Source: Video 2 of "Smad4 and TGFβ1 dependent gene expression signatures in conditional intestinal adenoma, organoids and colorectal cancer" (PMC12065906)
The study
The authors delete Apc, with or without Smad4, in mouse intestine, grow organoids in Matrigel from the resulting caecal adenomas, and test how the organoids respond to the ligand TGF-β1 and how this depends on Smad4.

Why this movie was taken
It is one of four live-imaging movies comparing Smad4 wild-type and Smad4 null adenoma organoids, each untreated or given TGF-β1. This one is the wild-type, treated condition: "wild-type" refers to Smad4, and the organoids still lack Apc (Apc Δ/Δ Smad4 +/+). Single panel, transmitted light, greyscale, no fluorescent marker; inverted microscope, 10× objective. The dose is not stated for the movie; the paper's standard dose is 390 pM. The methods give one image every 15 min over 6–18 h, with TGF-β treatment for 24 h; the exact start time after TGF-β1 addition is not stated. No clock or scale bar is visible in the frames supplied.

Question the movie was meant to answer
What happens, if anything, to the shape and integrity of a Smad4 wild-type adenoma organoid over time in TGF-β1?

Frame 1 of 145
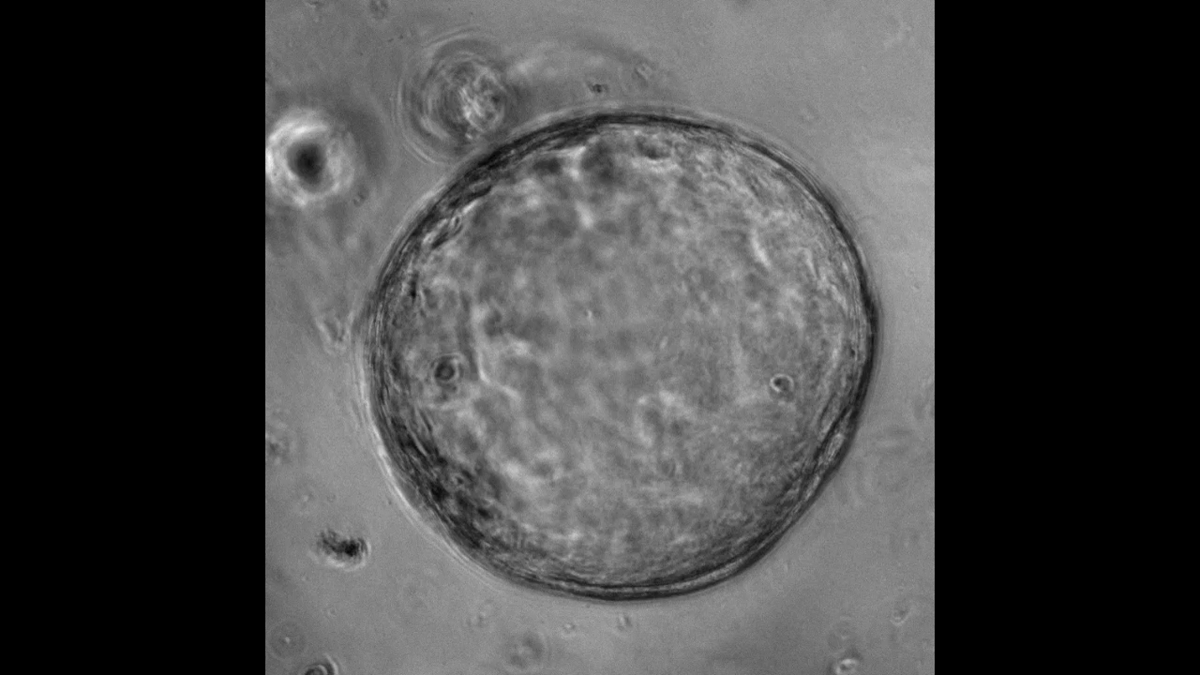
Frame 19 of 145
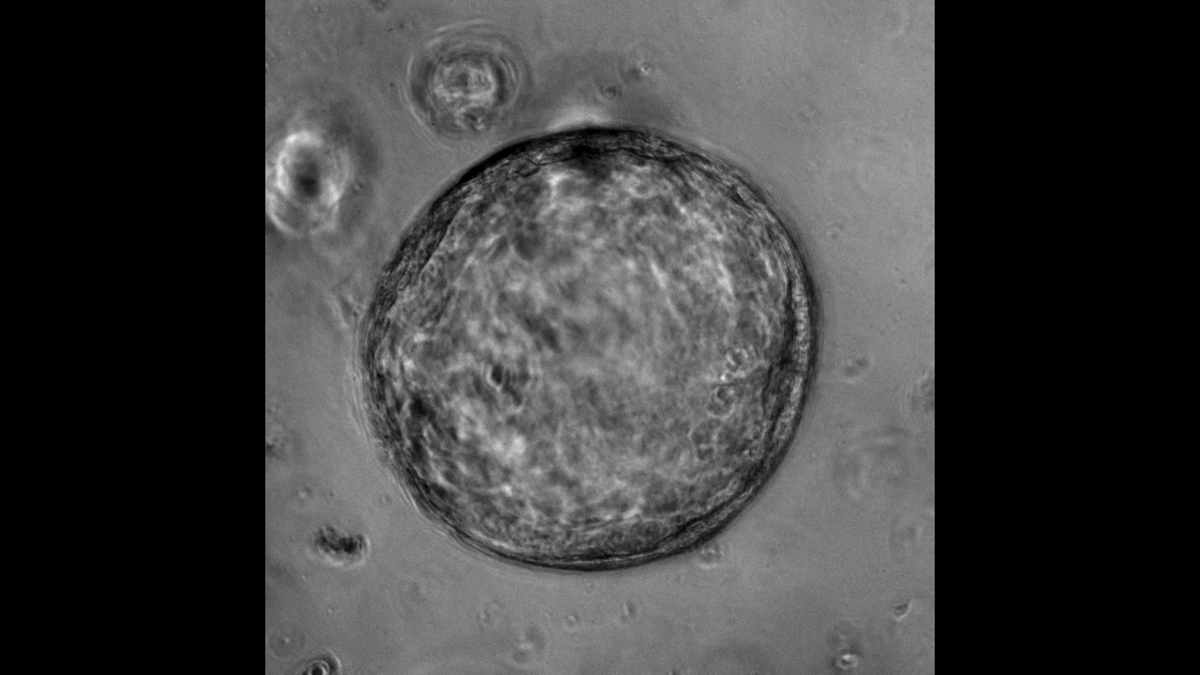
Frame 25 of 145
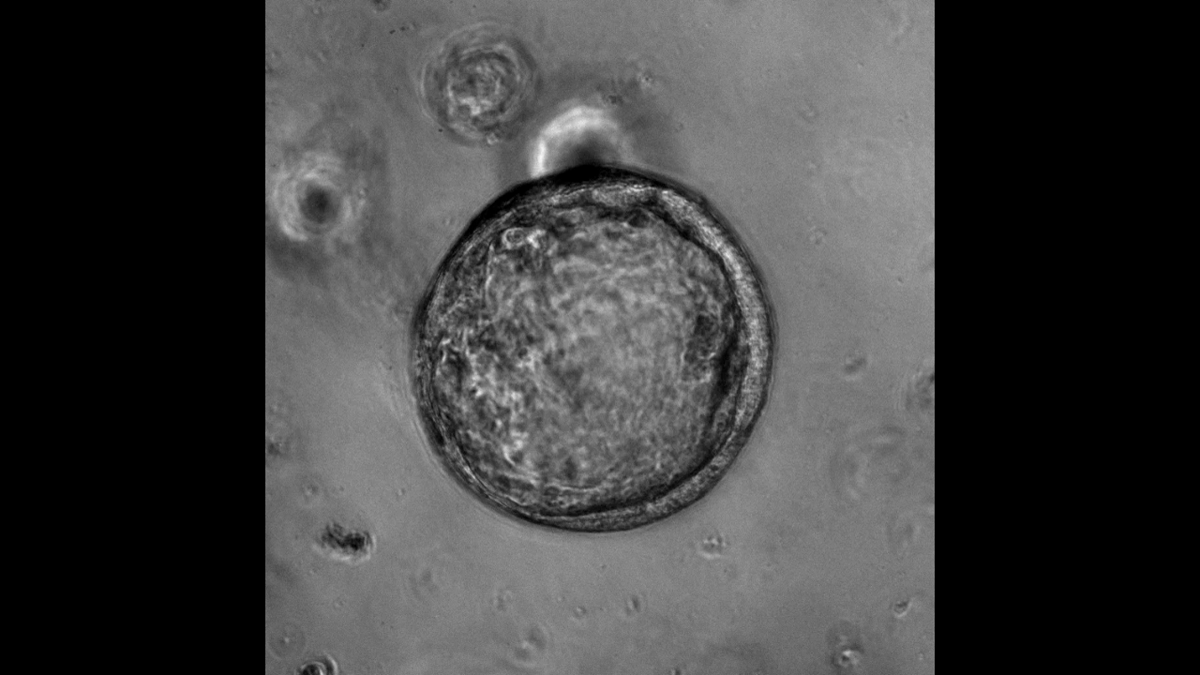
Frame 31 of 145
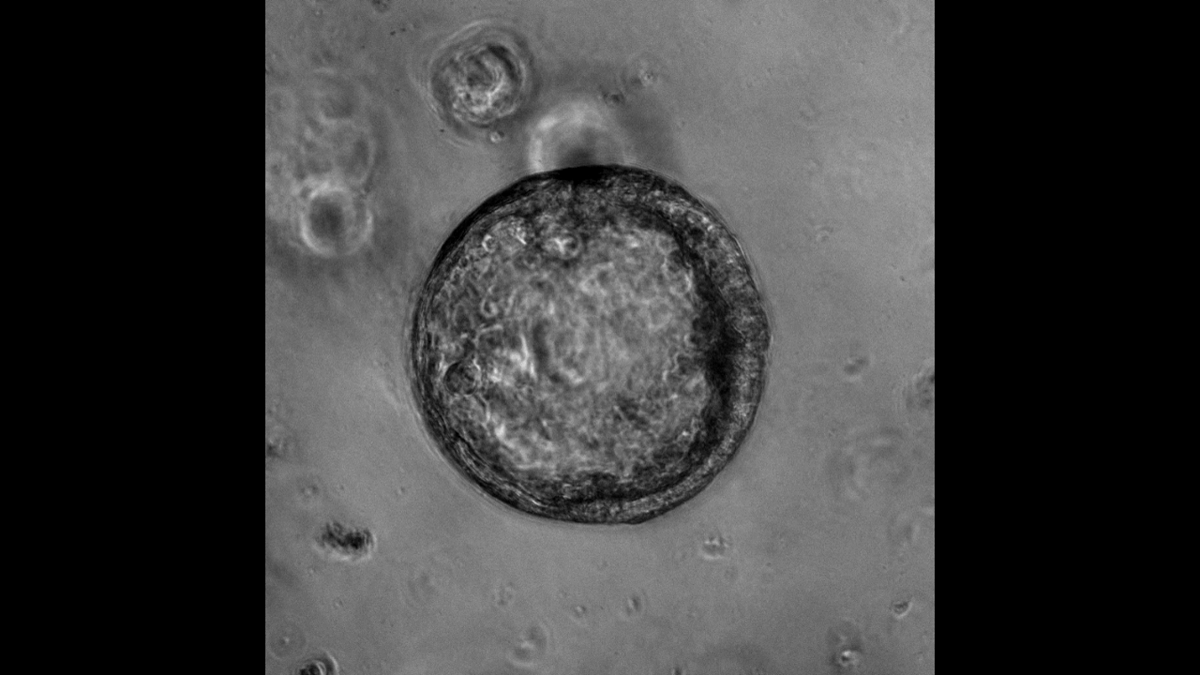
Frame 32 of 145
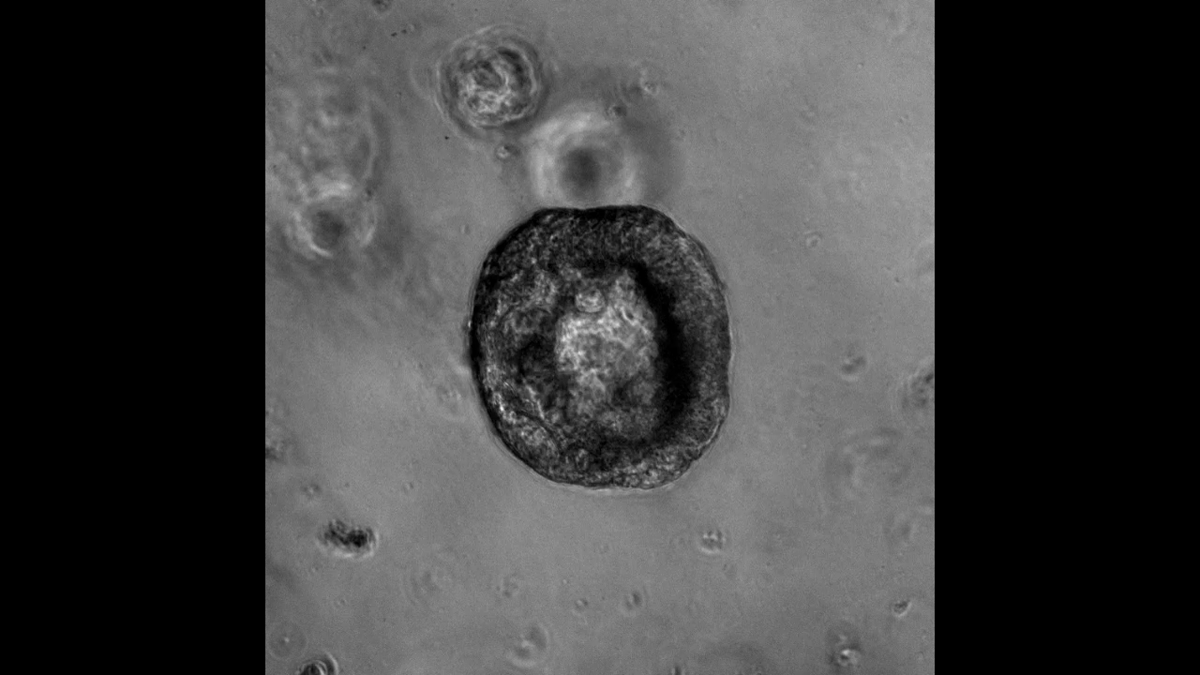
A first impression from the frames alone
Venting becomes proportionally larger as the cyst gets smaller, with no refilling between collapses. Seen: the cyst holds or swells slightly to frame 14. It then drops by frames 16, 25 and 32, with diameter losses of roughly a tenth, a fifth and a quarter, and shows plateaus or slow shrinkage but no visible reinflation between drops. Established: pumping cysts often alternate slow swelling with sudden leaks, and wall stress at a given pressure falls as radius shrinks and the wall thickens. Inference: a sheet leaking only when overstretched should be safer after each vent, yet here the later vents remove a larger fraction. This points to a falling leak threshold, active contraction that raises pressure, or secretion that stops after the first vent. Failed refilling and a weakened barrier are separate defects that the movie cannot split.

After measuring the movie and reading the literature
Treated cyst deflates stepwise; untreated cysts collapse too
One tumour organoid given TGF-β1 collapsed in three sudden steps, each removing a larger share of what was left and with no refilling between them, but all three untreated cysts measured also collapsed and stayed collapsed, so neither the treatment nor a size rule can be named as the cause.

The cause is untested: there is no tracer, pressure, junction or myosin signal, and only one treated wild-type cyst. What can be tested is whether the steps are real, whether the cyst refills, and whether untreated cysts differ.

The steps are real. A cyst that pumps fluid inwards can swell, give way, reseal and swell again. This one gives way three times in one recording: 516 to 466 px, 461 to 376 px, 371 to 294 px, losses of 9.7, 18.5 and 20.8% within single intervals, the last continuing downward. Debris stays nearly still and the wall thickens, so focus and drift are not the cause. Between steps the cyst loses about 5 px, where its earlier inflow would have added about 7 and 11.

The meaning is narrower. In absolute terms the steps remove 19.0, 23.5 and 13.5 million cubic pixels, with no upward trend. A constant-volume rule does not fit well either: it predicts lumen losses of 30, 44 and 100%, against about 30, 54 and 71%. Three events cannot decide, and random sizes would rise in order one time in six. Venting again while smaller and thicker-walled suggests a weaker barrier or rising tension. The source shows extra E-cadherin bands at 12-18 h and stress fibres at 48 h of TGF-β1, both later than these vents if recording began near addition.

Secretion stopping after the first vent fits poorly, since net swelling ended before it. The gaps are also short: the untreated wild-type cyst vents 7.2%, stays flat for ten intervals, then refills from 265 to 283 px. It then vents again and loses 26.6% over six images without refilling.

Collapse is not specific to treatment. It occurs in 4 of 4 further cysts, and none refills after its final collapse, including 3 of 3 untreated cysts. The clear three-step rising series is seen in 1 of 5 cysts. With one or two cysts per condition, no effect of TGF-β1 or Smad4 can be claimed.

The paper reports retraction with apoptosis, and its movie legend gives 390 pM. No size trace was found in what was read. The nearest account opened, a review, describes burst-heal cycles and oscillating intestinal organoids; otic vesicles reseal and refill after puncture. This is a failing version of a known cycle, seen once, with an untested mechanism.

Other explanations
1. Leak threshold falls. For: repeat venting at smaller size; Supplementary Fig. 10c shows extra E-cadherin bands, read there as degradation, by 12-18 h of TGF-β1, in both genotypes. Against: the vents fall 2-4 h into the recording (images 9, 13, 17), before the first treated blot time if recording began near addition; no barrier measure. About 0.45 as contributor; overlaps with the best explanation.
2. Active contraction. For: compact notched ball at frames 32-42; stress fibres after 48 h of TGF-β1 (Supplementary Fig. 8c). Against: 48 h is far later; elastic recoil looks the same. About 0.3 as contributor.
3. Secretion stops after the first vent. Against: net swelling had already ended at frames 8-14; the gaps of 3 intervals are shorter than the 10-interval lag before refilling in untreated wild-type (frames 28-49; then +3.05 px/image, frames 49-61). A net size trace cannot separate less inflow from more leak. About 0.2 as stated.
4. Chance order of three sizes: 1 in 6. Not excluded.
5. Several vents merged in one interval. Not excluded.
6. Culture or imaging stress rather than TGF-β1. For: 3 of 3 untreated cysts collapse. Against: the treated wild-type cyst collapses earliest, but it is also the largest. About 0.45 as contributor.
7. Focus, tilt or stage drift: about 0.02.

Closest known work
Nearest opened: PMC13571819, a review of lumen biophysics describing the burst-heal oscillator (Ruiz-Herrero 2017) and lumen oscillations in intestinal organoids (Tallapragada 2021); those primary papers were not opened. Same: sudden release from a fluid-filled epithelial shell. Left as new: a measured three-step series without refilling in one Apc-null cyst given TGF-β1, ending in collapse.
PMC6773445 (opened), zebrafish otic vesicle: puncture thickens the wall, the hole seals quickly and flux rises 2-5 fold until size recovers. Same: deflation with wall thickening. Differs: recovery.
PMC11247853, PMC6993169 (abstracts only): repeated or spontaneous blastocyst collapse marks poor quality or outcome. Differs: tissue; successive sizes not checked.
PMC12065906 (source, opened): retraction without kinetics.

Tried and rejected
Texture threshold merged neighbours; first polar fit returned no output. Large-patch debris registration was corrupted by the cyst and redone. Gradient-only rim check disagreed with the fit by about 8-29 px because it locked onto inner edges; not used for sizes, apart from an approximate rim offset. My earlier statement that rising fractions are mostly arithmetic was narrowed: a constant-volume rule misfits. Bright dome above the cyst: blurred, fixed in place and uncovered as the cyst shrinks, so probably an out-of-focus neighbour, though expelled material is not excluded. Late contours after frame 46 not used. Searches found no report of successive vents growing in fraction.

